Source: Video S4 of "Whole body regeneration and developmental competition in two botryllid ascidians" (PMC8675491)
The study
Botryllid ascidians are colonial marine chordates whose bodies (zooids and their primary and secondary buds) share one network of blood vessels embedded in a clear tunic. The vessels end in oval, closed sacs called ampullae, concentrated at the colony edge. The authors cut bodies out of colonies of Botryllus schlosseri and Botrylloides diegensis and follow the remaining tissue.

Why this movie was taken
It is one of the timelapses of B. schlosseri started right after surgery intended to remove all zooids and developing buds while leaving the vasculature, in an attempt to induce whole body regeneration. Single panel, stereomicroscope, apparently darkfield; no fluorescent marker, colours are natural. The printed clock runs from 00:00 to 93:05, read as hours:minutes. The methods give one image every 5 min, but the file has fewer frames than that implies. The view differs between first and last frames and looks closer at the end. An open arrow is drawn in the first frame; the caption does not say what it marks. No scale bar is visible.

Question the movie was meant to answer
What happens to the tissue left after surgery, and if any body forms, where does it come from?

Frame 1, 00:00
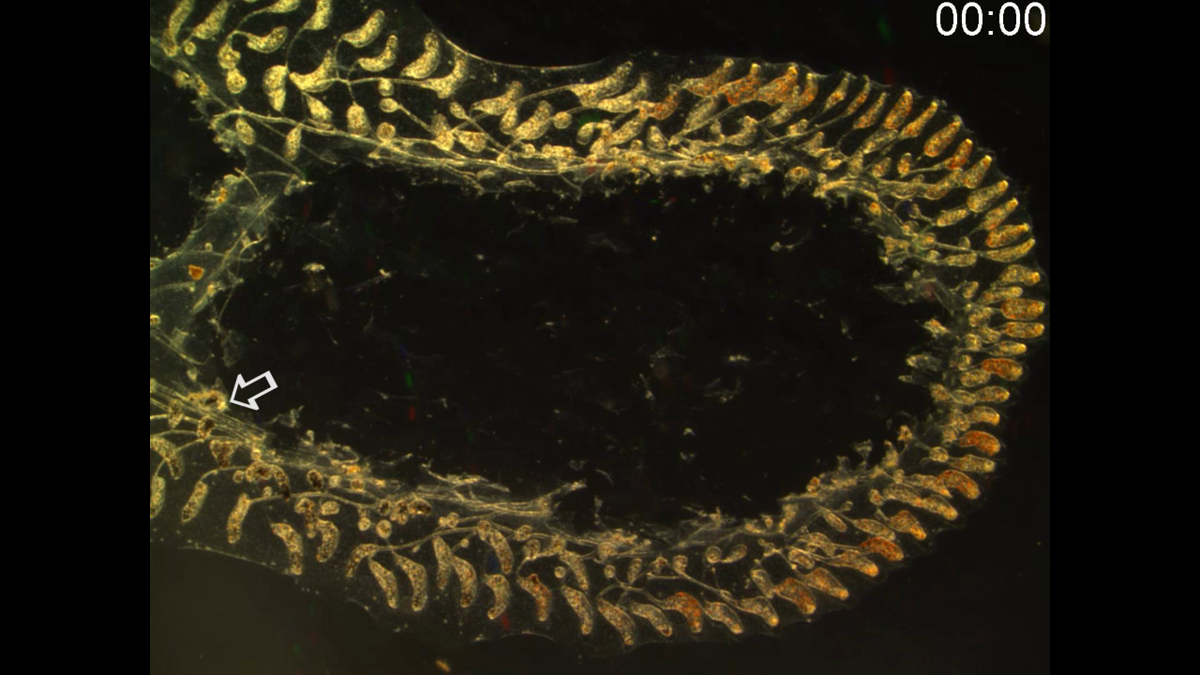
A *Botryllus* colony is many bodies on one circulation: zooids filter food, their hearts drive blood through shared vessels in the tunic, and each generation is replaced by buds growing from the body walls of the previous one. The ampullae, blind contractile sacs at the vessel tips, hold blood and pigment cells, help the colony attach and spread, and in other work keep blood moving after the zooids are gone [PMC7477574]. Surgery has just removed the colony's centre, leaving a cavity with a frayed inner rim of torn tunic and vessels and only scattered shreds inside. Around it, the marginal vasculature persists as a nearly closed band, with plump, cell-filled ampullae still pointing toward the intact outer edge, some dense with pigment cells. A single frame cannot show whether blood is flowing or the cut vessels have sealed.

The experiment asks whether this remnant merely survives, degenerates, or makes a body. A new body could arise from vessel wall and blood cells, as in whole body regeneration in *Botrylloides*, or from a scrap of bud the scalpel missed. I see no recognisable zooid, but the arrow points at a candidate: a small, pigmented streak ending in a pale lobe, lodged in the cut rim where one flank meets the narrow bridge opposite the colony's rounded end. It could be bud tissue or only torn, pigmented debris. A separate pigmented fleck lies on the bridge itself.

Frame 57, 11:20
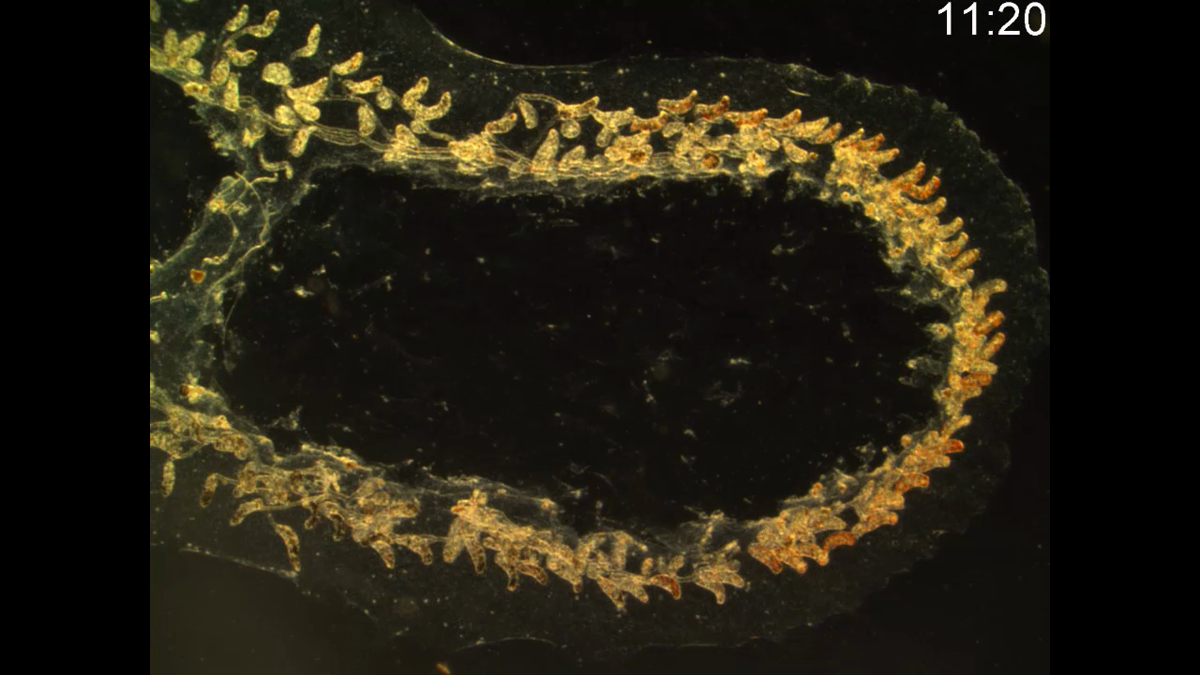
The vasculature is pulling back from the colony edge and condensing against the cut rim. The ampullae start to withdraw within the first two hours, a gap shows along parts of the margin by about 03:40, and it then widens around most of it, while the vessel stalks shorten and separate ampullae crowd into clumps. The tunic's scalloped outer edge and the wound cavity barely move, so the living vessels are withdrawing through a matrix that stays put, rather than the whole remnant shrinking or the wound closing.

The vessel epithelium is probably contracting and remodelling, perhaps after losing heart-driven blood pressure or its grip on the surrounding matrix. The ampullae stay plump, cell-filled and pigmented, which argues against simple draining or wholesale death. Similar retraction precedes whole body regeneration in *Botrylloides* [PMC7477574], but here it does not show that regeneration has begun. Retraction is uneven: the vessels farther from the rounded colony end, on one flank, remain more spread.

The arrowed scrap reorganizes meanwhile. By about 05:00 its pigmented streak has rounded into a compact ball with the pale lobe still attached, and the pair shifts a short way along the rim toward the bridge while neighbouring vessels pull the other way. Scraps of epithelium do round up and seal, so this favours living bud tissue over debris, though a torn vessel end could also round up.

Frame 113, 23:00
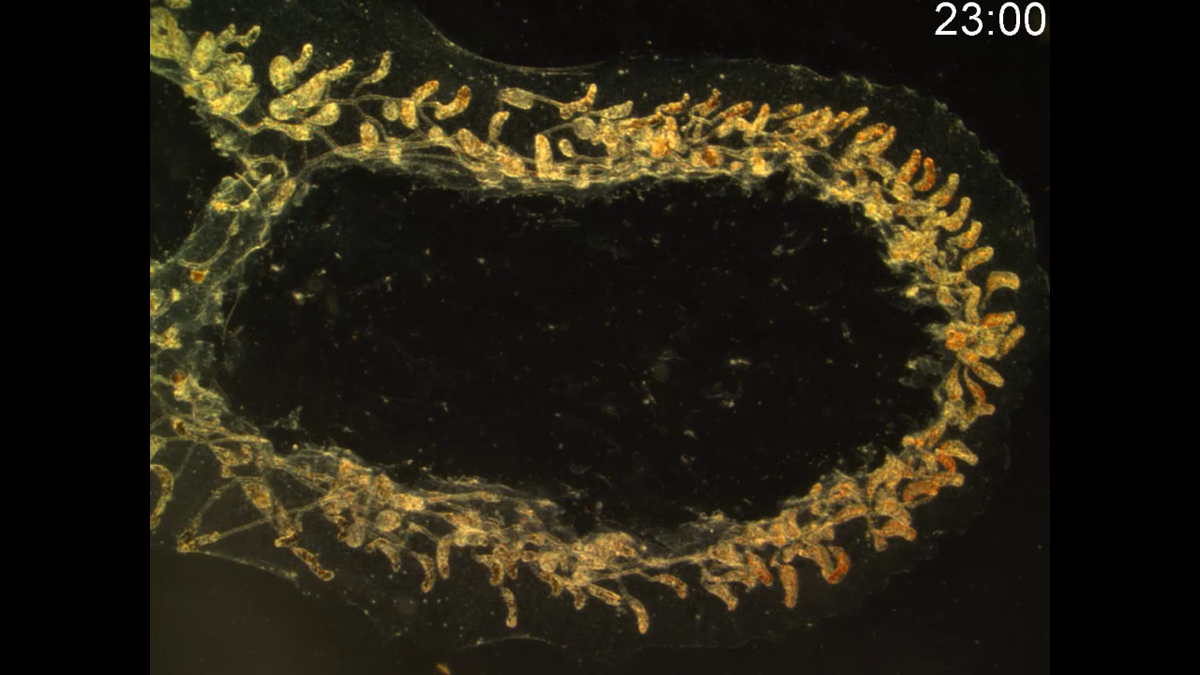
The vasculature has reversed direction: after staying condensed until about 15:20, its ampullae spread back toward the colony edge, most obviously after 19:00. Around the rounded end, clumps loosen into separate, curved ampullae on visible stalks, with gaps opening between them. On the opposite flank, thin, straight vessels now reach toward the tunic margin, as if under tension. The tunic edge and cavity rim hold still, so vessels are moving within the matrix. The early retraction was therefore reversible, which weakens it as a sign of committed regression or regeneration.

Re-extension probably means that the cut vessels have sealed enough to hold pressure, perhaps with ampullar contractions moving blood, while the tip epithelium regains its grip and pulls outward. Simple relaxation of contracted walls could contribute, but explains the straight, stretched stalks less well. The remnant is evidently alive and able to reorganize without recognizable zooids.

The arrowed scrap persists as a smooth, pigmented ball with its pale lobe, still creeping along the rim toward the bridge, and from about 19:00 a vessel reaches or overlaps it. A bud that has lost its parent would need such a blood supply, but contact and overlap look alike here. It has hardly grown, so I see no definite new body yet.

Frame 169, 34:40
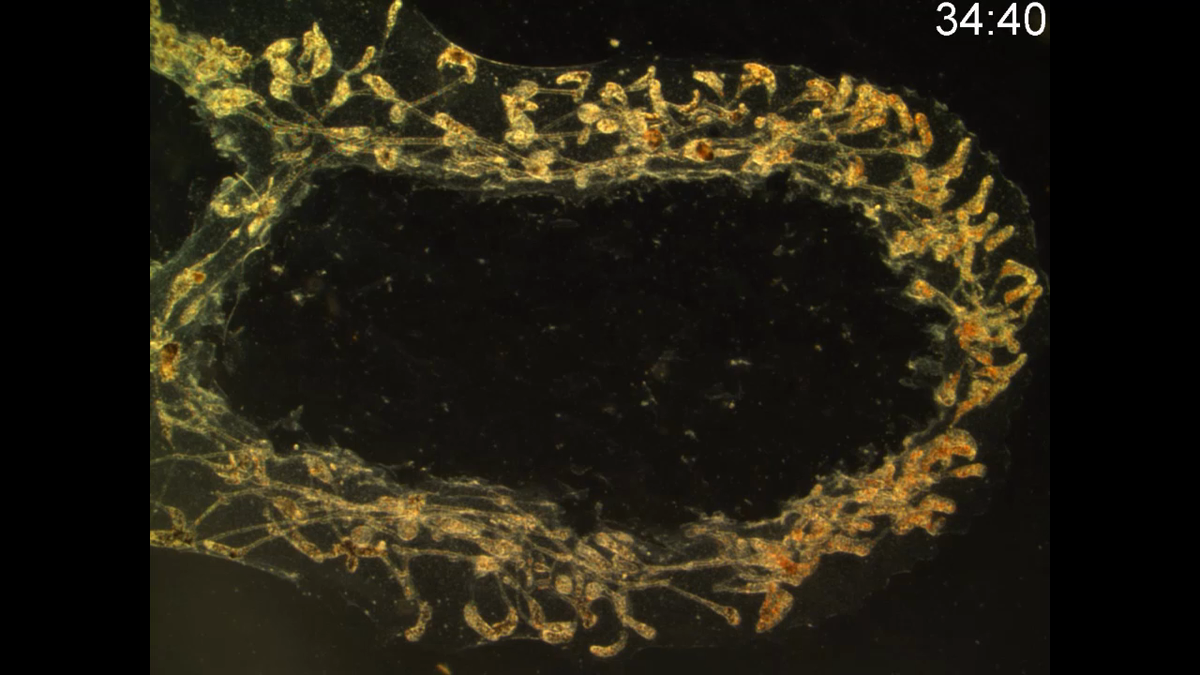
The vascular remnant keeps re-expanding, and its leading ampullae now reach much of the tunic margin. The spread is gradual until about 28:50, then more obvious on both flanks, where stalks lengthen, crowded vessels separate into an open mesh, and many ampullae hook or turn sideways at or near the tunic edge. Around the rounded end, neighbouring ampullae also slide past one another and regroup, while one stretch beside it stays clumped. Tips that advance, bend and shift sideways probably crawl through the matrix and meet resistance at its margin, drawing the vessels out behind them. This weakens simple relaxation as the explanation, although blood pressure may help inflate them. The cavity rim barely changes, so the vessels are not filling the wound.

The arrowed scrap begins to behave like a bud. It leaves the cut rim and moves onto the bridge, and its pale lobe fills out and becomes pigmented, so that it turns into two joined rounded bodies, the leading one darker, longer and about half as wide again as at 23:00. Migration toward vessels together with growth fits a missed bud better than debris or a passive clump of pigment cells; no siphon or other organ is visible.

Two other compact pigmented patches sit among the flank vessels near the rim and alternate abruptly between small and dark and larger and paler, often together. They are probably contractile sacs, either pigment-filled vessel swellings or other bud scraps.

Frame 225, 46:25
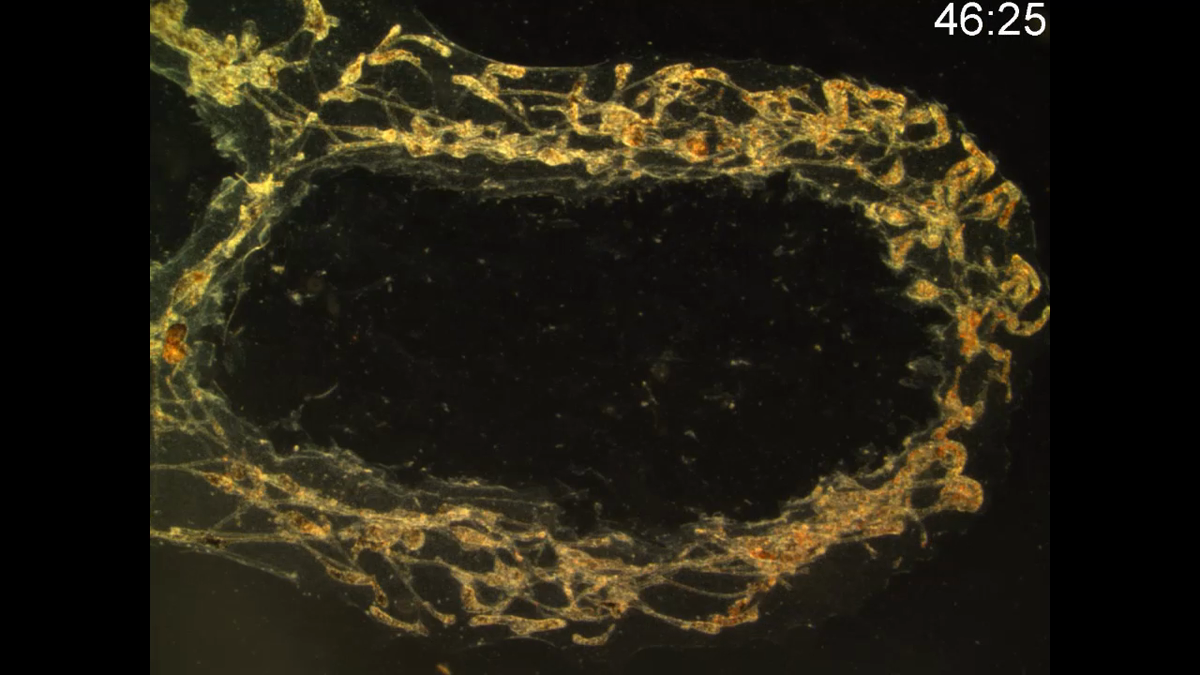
The remnant stops simply spreading and begins reshaping its vessels into a network. Leading ampullae that had reached the margin lengthen and fold, first into hooks and then, after about 42:25, into bends and runs along the tunic edge. This supports crawling tips being deflected by that boundary. On one flank they enclose wide meshes; overlap and true vessel fusion look alike here. The clumped stretch beside the rounded end stays condensed.

Vessels also leave the cut rim along both flanks, exposing a strip of nearly empty tunic. On one flank they gather, from about 40:30, into a thick, beaded strand, perhaps a temporary bundling of vessels or blood cells packing into a few channels.

The migrating scrap, now well onto the bridge opposite the rounded end, slows and becomes conspicuous as a pair of joined, smooth-edged bodies: a darker leading capsule and a strongly pigmented one behind it, against which vessels of the bridge now lie. Both have kept enlarging since 34:40, and the trailing one has deepened in pigment. Pigment cells alone could darken it, but not explain its growth, its smooth outline and its journey from the arrowed rim, so a missed bud is now the best reading. The two flank patches stay put, flickering between states without lasting enlargement, which weakens the case that either is growing.

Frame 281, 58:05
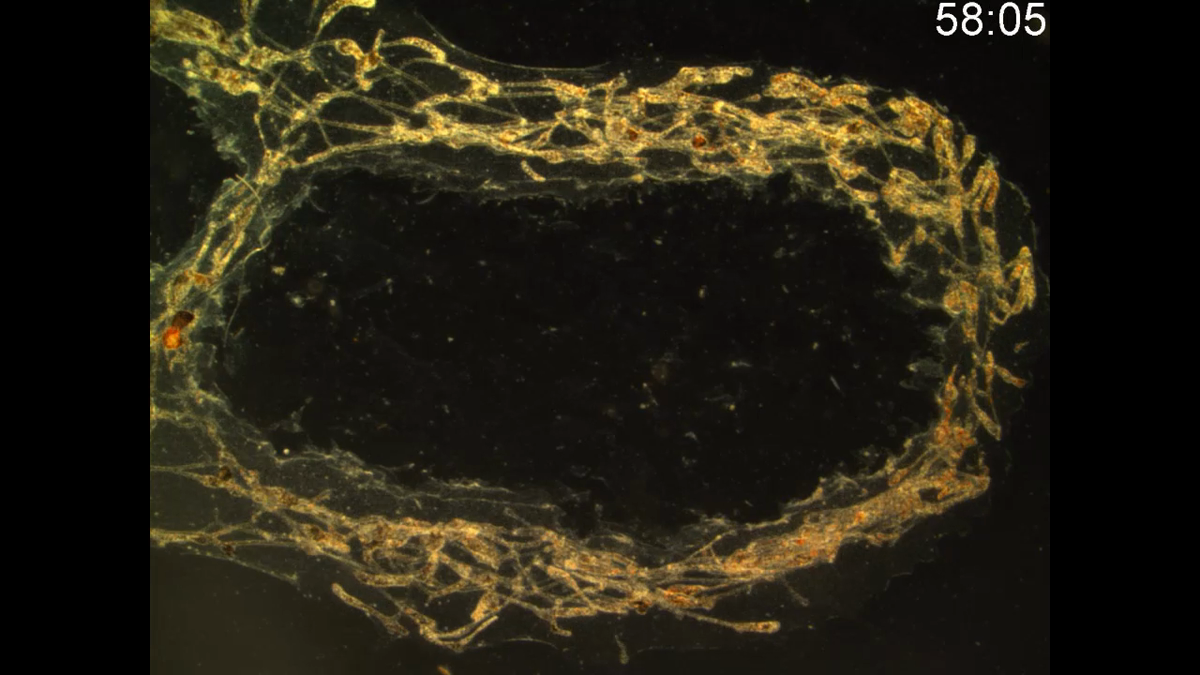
The remnant is combing its vessels into strands that run around the ring. Around the rounded end, hooked ampullae close into tight hairpins or slide into line with the margin, leaving more empty tunic at its edge; the clumped stretch beside it becomes a bundle of nearly parallel vessels. Crawling tips deflected along the boundary, pulling against one another, would probably produce this alignment, though wall contraction could contribute.

From about 52:15, the beaded strand along one flank loosens into several slender vessels and open meshes, so it was at least partly a temporary gathering of vessels. A few tips now also point toward the cut rim, but none crosses the cavity.

The bud-like pair on the bridge advances only a little further while it grows: the darker leading capsule tilts away along the bridge's wound-facing edge, the trailing body becomes a well-rounded, intensely pigmented mass, and the neck between them sharpens. Its slowing where vessels converge fits a bud that has found a blood supply, although no flow can be resolved at this scale. I see no zooid organization. The flank patches continue to switch between small and dark and larger and paler, so their smallness at the end of this interval says nothing about lasting shrinkage.

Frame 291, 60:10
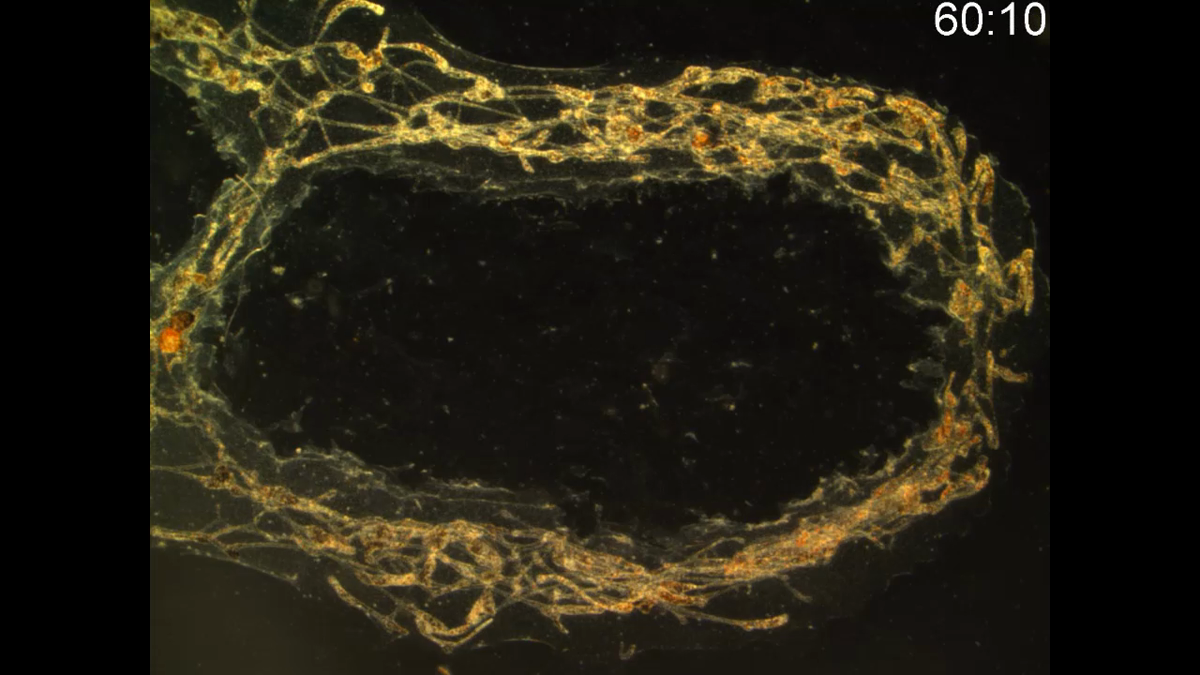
The remnant continues to slim and open its vessels over these two hours. Around the rounded end and the adjoining flank, crowded ampullae draw out into narrower, more separate tubes, and the parallel bundle beside that end loosens slightly. Crawling tips probably keep stretching a fixed amount of vessel wall, although blood shifting out of these segments would also thin them.

Pigmented blood cells may also be gathering: along the flank that carries the two pigmented patches, small rounded swellings become more distinct, some where vessels meet, as if cells lodge there when flow is slow.

Both flank patches switch together, within a single frame interval near 58:20, from small and dark to larger and paler. That is far too quick for growth. Two separate sacs changing at once while the vessels around them look unaltered points to shared contraction or blood pressure rather than local focus; in intact *B. schlosseri*, ampullae contract slowly and in synchrony across the colony [PMC9720745]. The paired bodies on the bridge stay joined and in place, the trailing one vividly pigmented and rounded, without visible zooid organization.

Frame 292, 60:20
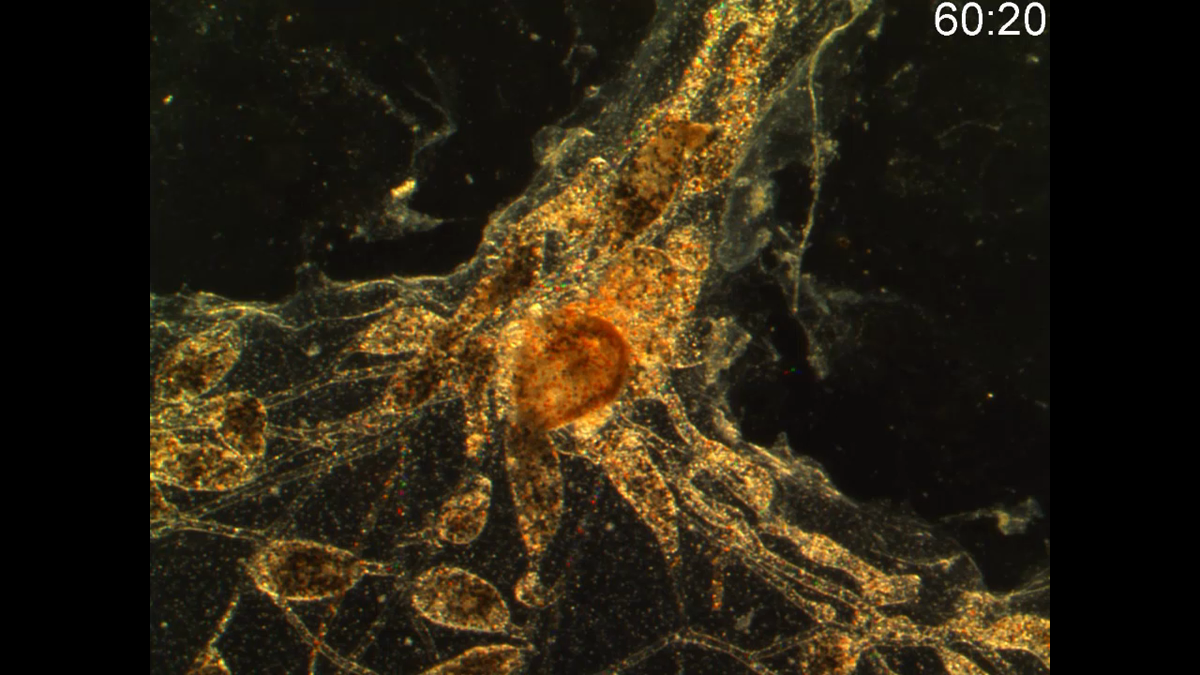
The jump in scale over these ten clock minutes is a change of view, not growth. The camera has moved in roughly three to four times on the bridge opposite the rounded end: its forked tunic, the frayed strand hanging from its wound-facing side and a tab on its other edge reappear around a vividly pigmented mass in nearly the same relation, so this is almost certainly the trailing body of the migrating pair. Its leading capsule should lie where a granular, pigmented clump now adjoins the mass. The elongated dark sac farther along the bridge lies too far off to be that capsule, nearer the pigmented fleck seen there since 00:00.

At this scale, the pigmented mass looks like a discrete body, with a smooth, curved, thickened rim along one side, surrounded by granular blood and pigment cells. Such a rim would fit an epithelium-bounded bud or small zooid that escaped surgery, making loose pigment-cell packing less likely, though a swollen vessel full of cells could look similar. Vessels and plump ampullae converge around the mass, so it could be supplied with blood, but connections are hard to separate from overlap. I see no siphon, gill slits or heartbeat, so its identity is not settled by structure alone.

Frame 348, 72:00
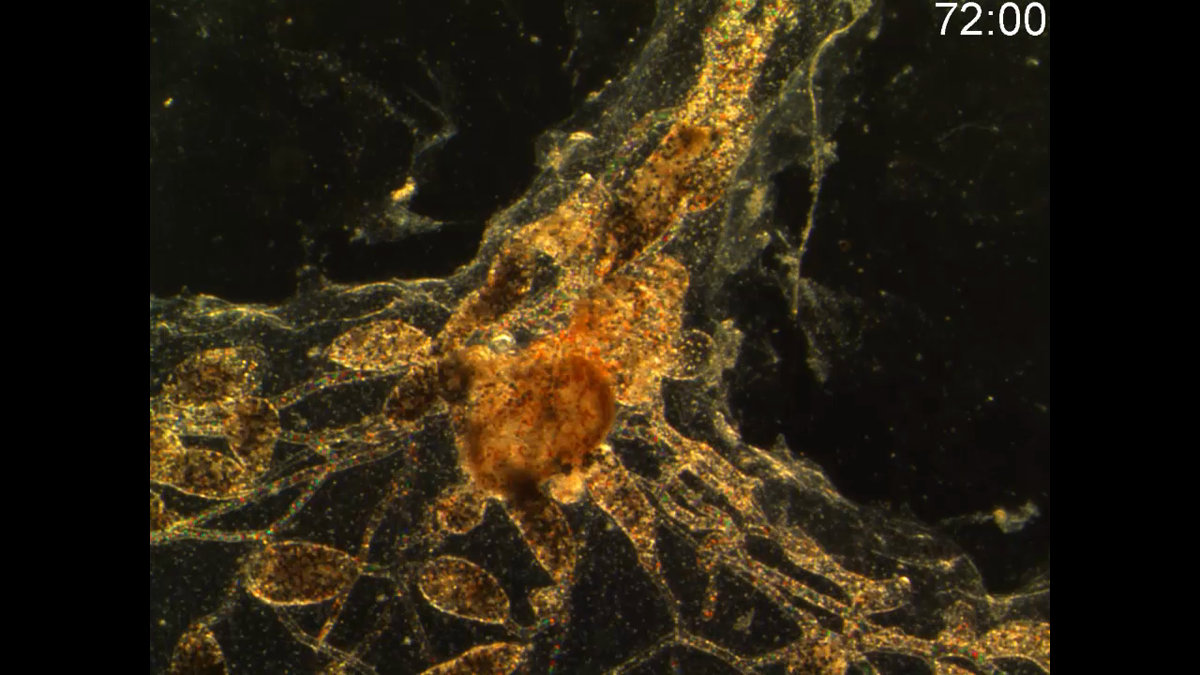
The bridge mass is behaving like a living, hollow, contractile body. It flips between two states, full with a thin rim and drawn in with a bold rim, and the change is completed between one frame and the next, about 10 to 15 minutes; sometimes one state holds for several frames, sometimes it alternates. The vessels and tunic beside it stay sharp and still, so this is not a shift of focus. Contraction of a muscular body wall would explain such abrupt, reversible changes better than slow filling, but frames this far apart undersample any rhythm, and a contractile, blood-filled vessel is not yet excluded.

Beneath the flips it grows: compared in the drawn-in state, it is about a third wider at 72:00 than at 60:20. The gain is first mainly sideways, toward the ampullae of the neighbouring flank, while its outer end has advanced little.

A small pale, rounded lobe becomes distinct at its edge beside the bold rim, and a much smaller pale crescent lies on the opposite side. Either could be a bud, a vessel end or part of the body. The nearby ampullae stay plump and mostly in place, although the mass now overlaps or abuts the closest ones. The elongated dark sac on the bridge shows no comparable growth. I still see no siphon or gill slits.

